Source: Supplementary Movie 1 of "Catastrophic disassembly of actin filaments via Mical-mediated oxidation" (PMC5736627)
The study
The authors use purified proteins to ask how oxidation of actin by Mical, an enzyme that modifies two methionines (M44 and M47), affects the behaviour and structure of actin filaments. They combine single-filament TIRF microscopy, cryoEM, crystallography and biochemistry.

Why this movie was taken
It shows the unoxidized actin, the comparison for a matching movie of Mical-oxidized actin. No cells are present. Rabbit skeletal muscle actin, a fraction of it (15% in the stated TIRF mixtures) labelled with Alexa488 (white on black), was polymerized in a flow chamber and aged on the slide for at least 45 min. The filaments are untethered, on a Pluronic-coated surface in buffer containing methyl cellulose and ATP. Free actin monomers were then washed out and the filaments filmed by TIRF. Single panel; the printed clock runs from 0 to 340 s over 35 frames, about 10 s apart. Scale bar 10 µm.

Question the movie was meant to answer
Once free monomers are removed, do the lengths, number or continuity of unoxidized filaments change over time, and if so how fast and where along the filament?

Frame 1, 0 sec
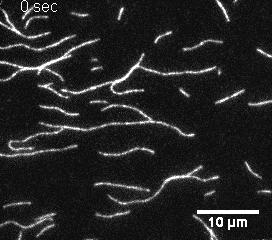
The system is purified actin alone: each filament is a two-stranded helix of subunits held together by non-covalent contacts, including those of the D-loop, the segment that carries M44 and M47. Neither methionine has been oxidized here. From other work, subunits hydrolyse ATP and release phosphate within minutes of assembly, so after at least 45 min of ageing these filaments should be mostly ADP-actin. Free monomer normally replaces subunits lost from the ends. The washout removes that supply, so the filaments should shorten, mainly from the barbed end, where ADP-actin typically loses several subunits per second, roughly 1 µm per minute. The movie tests whether loss stays at the ends and at that pace, or whether filaments also break along their length.

At time zero the population is intact and well polymerized. Filaments range from about 1 µm to some 20 µm or more, and the Alexa488 signal runs along most of them without clear gaps. The brighter stretches and apparent forks are probably filaments lying side by side or crossing, pressed together by methyl cellulose, since no branching protein is listed. The gentle curves fit semiflexible, untethered polymers. One frame cannot show polarity or whether shortening has begun.

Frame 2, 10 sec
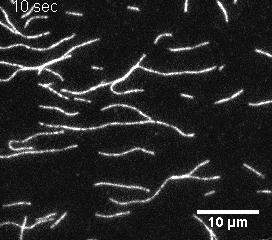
Brownian motion dominates this interval, with no clear shortening. Short filaments translate and rotate by up to a few micrometres while the long ones barely shift, as expected if drag and methyl cellulose crowding restrain long polymers more. One filament of about 6.5 µm slides roughly 2 µm with no obvious change in length. At the expected barbed-end rate, 10 s would remove less than 0.2 µm, close to the resolution limit, so this does not show that depolymerization is absent.

The apparent forks behave like overlaps: in the lower one, a free arm extends by about 1.4 µm as if one filament slid along its partner, and elsewhere a filament tip separates from its long neighbour. Both support the earlier reading of unbranched filaments in contact. One faint, very short filament is no longer seen at its place; it probably diffused away, since end loss would be too slow. A small dim notch beside one overlap is not yet evidence of a break, and no filament clearly severs.

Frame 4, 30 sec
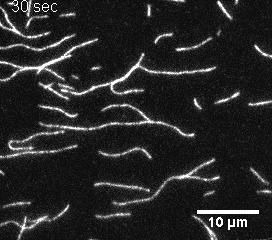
The actin population stays polymerized over these 20 s, but two filament ends may already be losing subunits. One filament of about 5 µm keeps one end in place while the other draws back by roughly 0.7 µm. The long filament of the lower fork does the same: the end beyond the arms holds while its free tail recedes by about 0.6 µm. Both retreats run near 2 µm per minute, about twice the rate measured for ADP-actin barbed ends in other work [PMC3181223]. The first tip thickens as it recedes and the second swings, so curling or wobble could account for part of each. Many other long filaments keep their length, which excludes nothing, because the expected loss is only about 0.3 µm.

In the lower fork, the tail of the upper filament briefly peels away from its partner at 20 s, then lies back along it while the free arm extends. This strengthens the case for sliding overlap rather than a branch. Short filaments rotate, bend and relocate by micrometres; one about 2 µm long keeps its length while doing so. Near the lower cluster, a drifting filament now touches its neighbours; annealing is possible, but overlap is likelier. No filament clearly breaks.

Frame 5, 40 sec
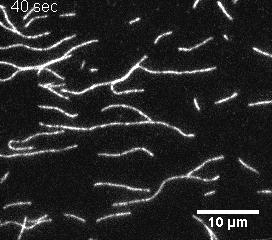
The filaments keep sliding and diffusing, and the lower fork now gives its clearest evidence of overlap. Its upper arm extends by about 1.5 µm while the thick, bright stretch behind the junction thins to roughly single-filament intensity. One polymer is sliding out along its partner; the arm is not elongating, and the washout leaves little monomer for growth anyway. The filament that touched the lower cluster is free again at roughly 3.5 µm, so that contact was most likely transient overlap, not annealing.

The end-loss candidate retreats again: its fixed end stays put while the thicker tip draws back by about 0.4 µm, leaving just under 4 µm. A repeated retreat at the same end favours depolymerization, probably from the barbed end, but it is faster than expected and the thick tip could still be curling. A filament near the fork drifts about 2 µm with its 4 µm length unchanged. No filament clearly breaks.

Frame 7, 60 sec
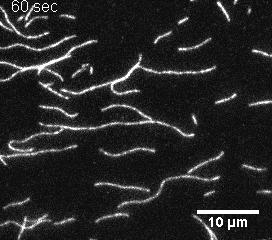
Loss from ends begins to stand out from diffusion, while the actin filaments stay continuous along their length. The hooked tip of the central overlap and the free tail of the lower fork's long filament each draw back by about 0.7 µm in 20 s along paths that stay in place, roughly 2 µm per minute. The short upper tip of the central overlap also recedes slightly. The first end-loss candidate loses another 0.2-0.3 µm at its thick tip, slower than before. Several ends retreating while the rest of each path holds favours dissociation of subunits. A drifting 2 µm filament also measures a few tenths of a micrometre less, though tilting out of the TIRF field could mimic this. Other drifting filaments, about 3.5-4 µm long, show no measurable change, so shortening is not uniform.

At the lower fork, the upper arm's base now lifts away from its partner, leaving a narrow dark gap. It is a separate filament of about 6.5 µm, which confirms the overlap reading. The other hooked filament, next to the longest one, swings its end back onto that neighbour and again forms an apparent fork by simple contact. Below the left overlap, a filament of about 2.7 µm that had drifted in to lie across its neighbours diffuses away. The short stub left behind was there from the start, so this is separation, not breakage.

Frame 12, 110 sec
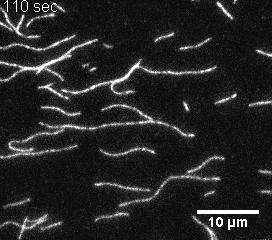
The actin now loses subunits from some ends while others hold, and no filament clearly breaks along its length. The upper-left tip withdraws by about 1.7 µm, mostly between 70 and 100 s, along a path that does not move. In the central overlap the hooked tip draws back by 0.9 µm and the short upper tip by about 0.7 µm, both in the first 20 s, and then both hold. Sliding of one filament would push one end out as another drew in, yet the overlap's two other ends stay put, so end loss fits better. The lower fork's long filament loses another 0.3 µm and stops, and the first end-loss candidate now holds near 3.7 µm.

Loss therefore comes in runs of about 2 µm per minute or more, followed by holds. Several isolated filaments of about 3.5-9 µm keep their length to within roughly 0.3 µm, although steady ADP-actin loss would remove about 0.8 µm. In other single-filament work, ends that are depolymerizing also pause, at times that differ between filaments [PMC3181223]; surface contact or residual monomer could contribute here.

Short filaments keep diffusing. One of about 1.7 µm touches a long filament near 80 s, then leaves with its length unchanged, so contact led to neither annealing nor severing. Another vanishes between 90 and 100 s, probably by diffusing away.

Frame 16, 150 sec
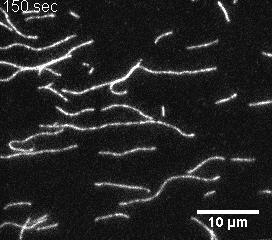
The unoxidized actin again loses subunits at a few ends, and the filaments stay continuous along their length. In the central overlap, the hooked tip starts to retreat again and draws back fairly steadily, by about 1.2 µm in 40 s, while the other visible ends of that overlap hold still; this end can therefore lose subunits, stop and resume. Two ends of the left overlap retreat as well, its long tip by about 0.7 µm and the short arm beneath it by about 0.9 µm, and the upper-left tip gives up about 0.3 µm. These paces, roughly 1-2 µm per minute at the faster ends, lie at or somewhat above typical ADP-actin barbed-end loss, though polarity is not visible. Most isolated filaments still change by no more than 0.2-0.3 µm, so loss is uneven; differences in nucleotide state, surface contact or local residual monomer are possible reasons.

Two new end-to-end gaps are not breaks. A filament of about 6.5 µm slid roughly 2.5 µm toward its neighbour with its length unchanged, and another of about 4 µm drifted in to lie beyond the lower fork's upper arm. No filament clearly severs.

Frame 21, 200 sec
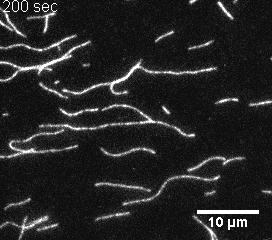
Several unoxidized filaments now lose actin from a visible end while staying continuous along their length. In the upper left, one tip withdraws by about 2.1 µm along an otherwise unmoved path, and the short arm under the left overlap loses roughly 1.7 µm. These are about 2-2.5 µm per minute, or some 12-15 subunits per second, about twice the 6 per second measured for ADP-actin barbed ends elsewhere [PMC3181223]. The brighter and dimmer stretches of both filaments stay in place as the tips recede, so sliding is unlikely to explain it; the reason for the high rate is open. A freely drifting filament shortens from about 5 to 4.2 µm, nearer the expected pace, which shows that loss is not limited to filaments held in overlaps.

A fragment of about 1 µm shrinks progressively to a dot and is gone by 190 s, and a drifting filament near the upper left falls from about 1.8 to 1 µm and is gone by 200 s. Both probably depolymerized, although tilting or drifting out of the TIRF field is possible. Loss remains uneven: the hooked tip has stopped retreating, and many other filaments barely change.

A short filament leaves its partner and the partner remains unbroken, while a new T is one filament touching another. No severing is evident.

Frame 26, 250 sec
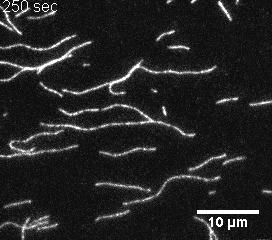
Loss of actin from ends continues in part of the population, mostly as brief runs between holds. The short filament below the left overlap loses about 0.8 µm from one end within the first 20 s and then keeps its length, while its other end only swings. A 1.8 µm filament near the scale bar keeps its length until 230 s, then falls to about 1 µm by 250 s, also from one end. Each run is about 2 µm per minute or faster, some 13-15 subunits per second. The hooked tip makes one step of about 0.4 µm near 210 s. Slower loss also occurs: the upper-left tip withdraws by another 0.7 µm, and the freely drifting filament goes from about 4.2 to 3.6 µm, near the 5-6 per second typical of ADP-actin. One-sided loss fits barbed-end dissociation. Many long filaments keep their ends in place.

The last micrometre of the arm under the left overlap vanishes within 10 s, too fast for the loss seen before; the remnant probably swung onto the bundle or came off. A nearby dot also disappears, perhaps after depolymerizing fully.

The T separates with its crossbar intact. Two ends now lie close together beyond the lower fork's arm; annealing is possible, but contact is enough to explain it. No filament clearly severs.

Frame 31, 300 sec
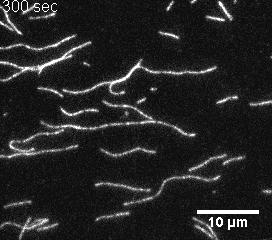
The unoxidized actin stays intact along its length, and end loss becomes harder to find than in the last two intervals. The clearest case is the short filament above the scale bar, which goes from about 1 µm to a dim dot by 270 s and then stays there. That continues its run of loss at about 2 µm per minute, after which either a small remnant resists further dissociation or it is too small to measure. The short filament below the left overlap has stopped losing length: one end swings while the total stays near 4.3 µm. The upper-left and hooked tips hold as well. The unevenness varies in time along with filament, so sustained barbed-end loss at one rate is not a good description of this population.

Near the centre, two filament ends that lay almost tip to tip swing about 1.7 µm apart. Because one had slid toward the other earlier, this is separation without annealing, not a break. A short filament brushes the fork beside them and leaves it uncut, and two filaments under the scale bar separate sideways, both continuous. A faint speck under the fork's arm probably diffused in. No severing is evident.

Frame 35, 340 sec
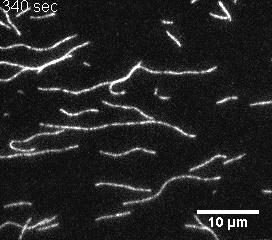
The unoxidized actin shows little further end loss as the movie closes: its filaments diffuse and touch, and changes in length are barely measurable. The short upper tip of the central overlap retreats only about 0.2 µm. Isolated filaments of roughly 1.6-3.3 µm rotate and relocate with unchanged length, and the upper-left and hooked tips hold. The dim dot above the scale bar also persists, so a remnant this small is not lost quickly, though it cannot be sized.

The 4 µm filament below the left overlap swings its end up to its long neighbour's tip. At 330 s the two read almost as one line, but at 340 s a dark gap separates them again. This was contact without annealing. Near the top, a short piece beside a longer filament is one that drifted down, not a severed fragment. Another touches the fork's upper arm and leaves it intact.

Over 340 s, uneven loss at ends without visible severing, removing only about one-eighth of the visible filament length, is the baseline for the oxidized actin.

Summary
These filaments are purified, unoxidized actin, mostly ADP-bound after ageing. With free monomer washed out, subunits lost from the ends are not replaced. Thermal motion dominates what is seen: short filaments drift and rotate, while long ones hardly move. By 40-60 s the lower fork proves to be two overlapping filaments sliding apart.

End loss is present from the first minute and is uneven. One 5 µm filament loses about 1.4 µm by 60 s, then stays near 3.7 µm to the end. The lower fork's long filament draws back at one end by about 2.2 µm, mostly before 70 s and again near 190-210 s. The hooked tip loses about 3 µm in steps between 40 and 210 s, then holds. The upper-left tip withdraws by about 4.8 µm between 60 and 250 s, then almost stops. One drifting filament shortens from about 6.6 µm to 3.5 µm by 250 s, roughly 5 subunits per second. A short filament above the scale bar shrinks to a dot between 230 and 270 s. Meanwhile the longest central filament and two isolated ones of about 9 µm keep both ends in place for 340 s. No filament clearly severs.

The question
The movie answers this well for length and continuity. Well-separated long filaments remain unbroken from 0 to 340 s, and total visible filament length falls by only about one-eighth. Length changes only at ends, in a subset, often as runs of about 2-2.5 µm per minute separated by holds of tens of seconds or longer (compare 60, 110, 200 and 250 s). That is about twice the 6 subunits per second measured for ADP-actin barbed ends elsewhere [PMC3181223]. One-sided loss suggests barbed ends, but polarity is not visible. Filament number is unreliable, because short filaments drift in, out and possibly away from the surface. Severing inside crowded overlaps cannot be excluded. In the matching movie of oxidized actin, visible polymer falls by more than 90% in the same time, so this slow, patchy loss is a clear contrast; other work puts oxidized ADP-actin disassembly above 80 subunits per second [PMC8452626].

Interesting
First, some ends never retreat and others stop and sometimes restart (the hooked tip at 80, 120, 150 and 210 s). Pauses that begin at different times in different filaments are known from single-filament work [PMC3181223]; light-induced damage to labelled subunits, surface contact or residual monomer could explain them. The pausing is fairly certain, its cause is not. Vary illumination and label fraction, and repeat under continuous flow.

Second, long filaments keep wavy or hooked shapes for 340 s, although the actin is untethered. Local sticking probably adds to methyl cellulose confinement, and might protect ends. I am moderately sure of sticking and unsure about protection. Compare coatings and methyl cellulose concentrations, measuring shape fluctuations and end loss together.

Third, filament ends that meet do not visibly join: one pair lies tip to tip at 250 s and swings apart by 270 s, and another meets at 330 s but shows a gap at 340 s. Contact lasting tens of seconds was not enough for stable annealing here, perhaps because polarity or alignment was wrong. Two-colour filaments and longer filming would distinguish joining from contact, which matters because annealing could hide breaks.

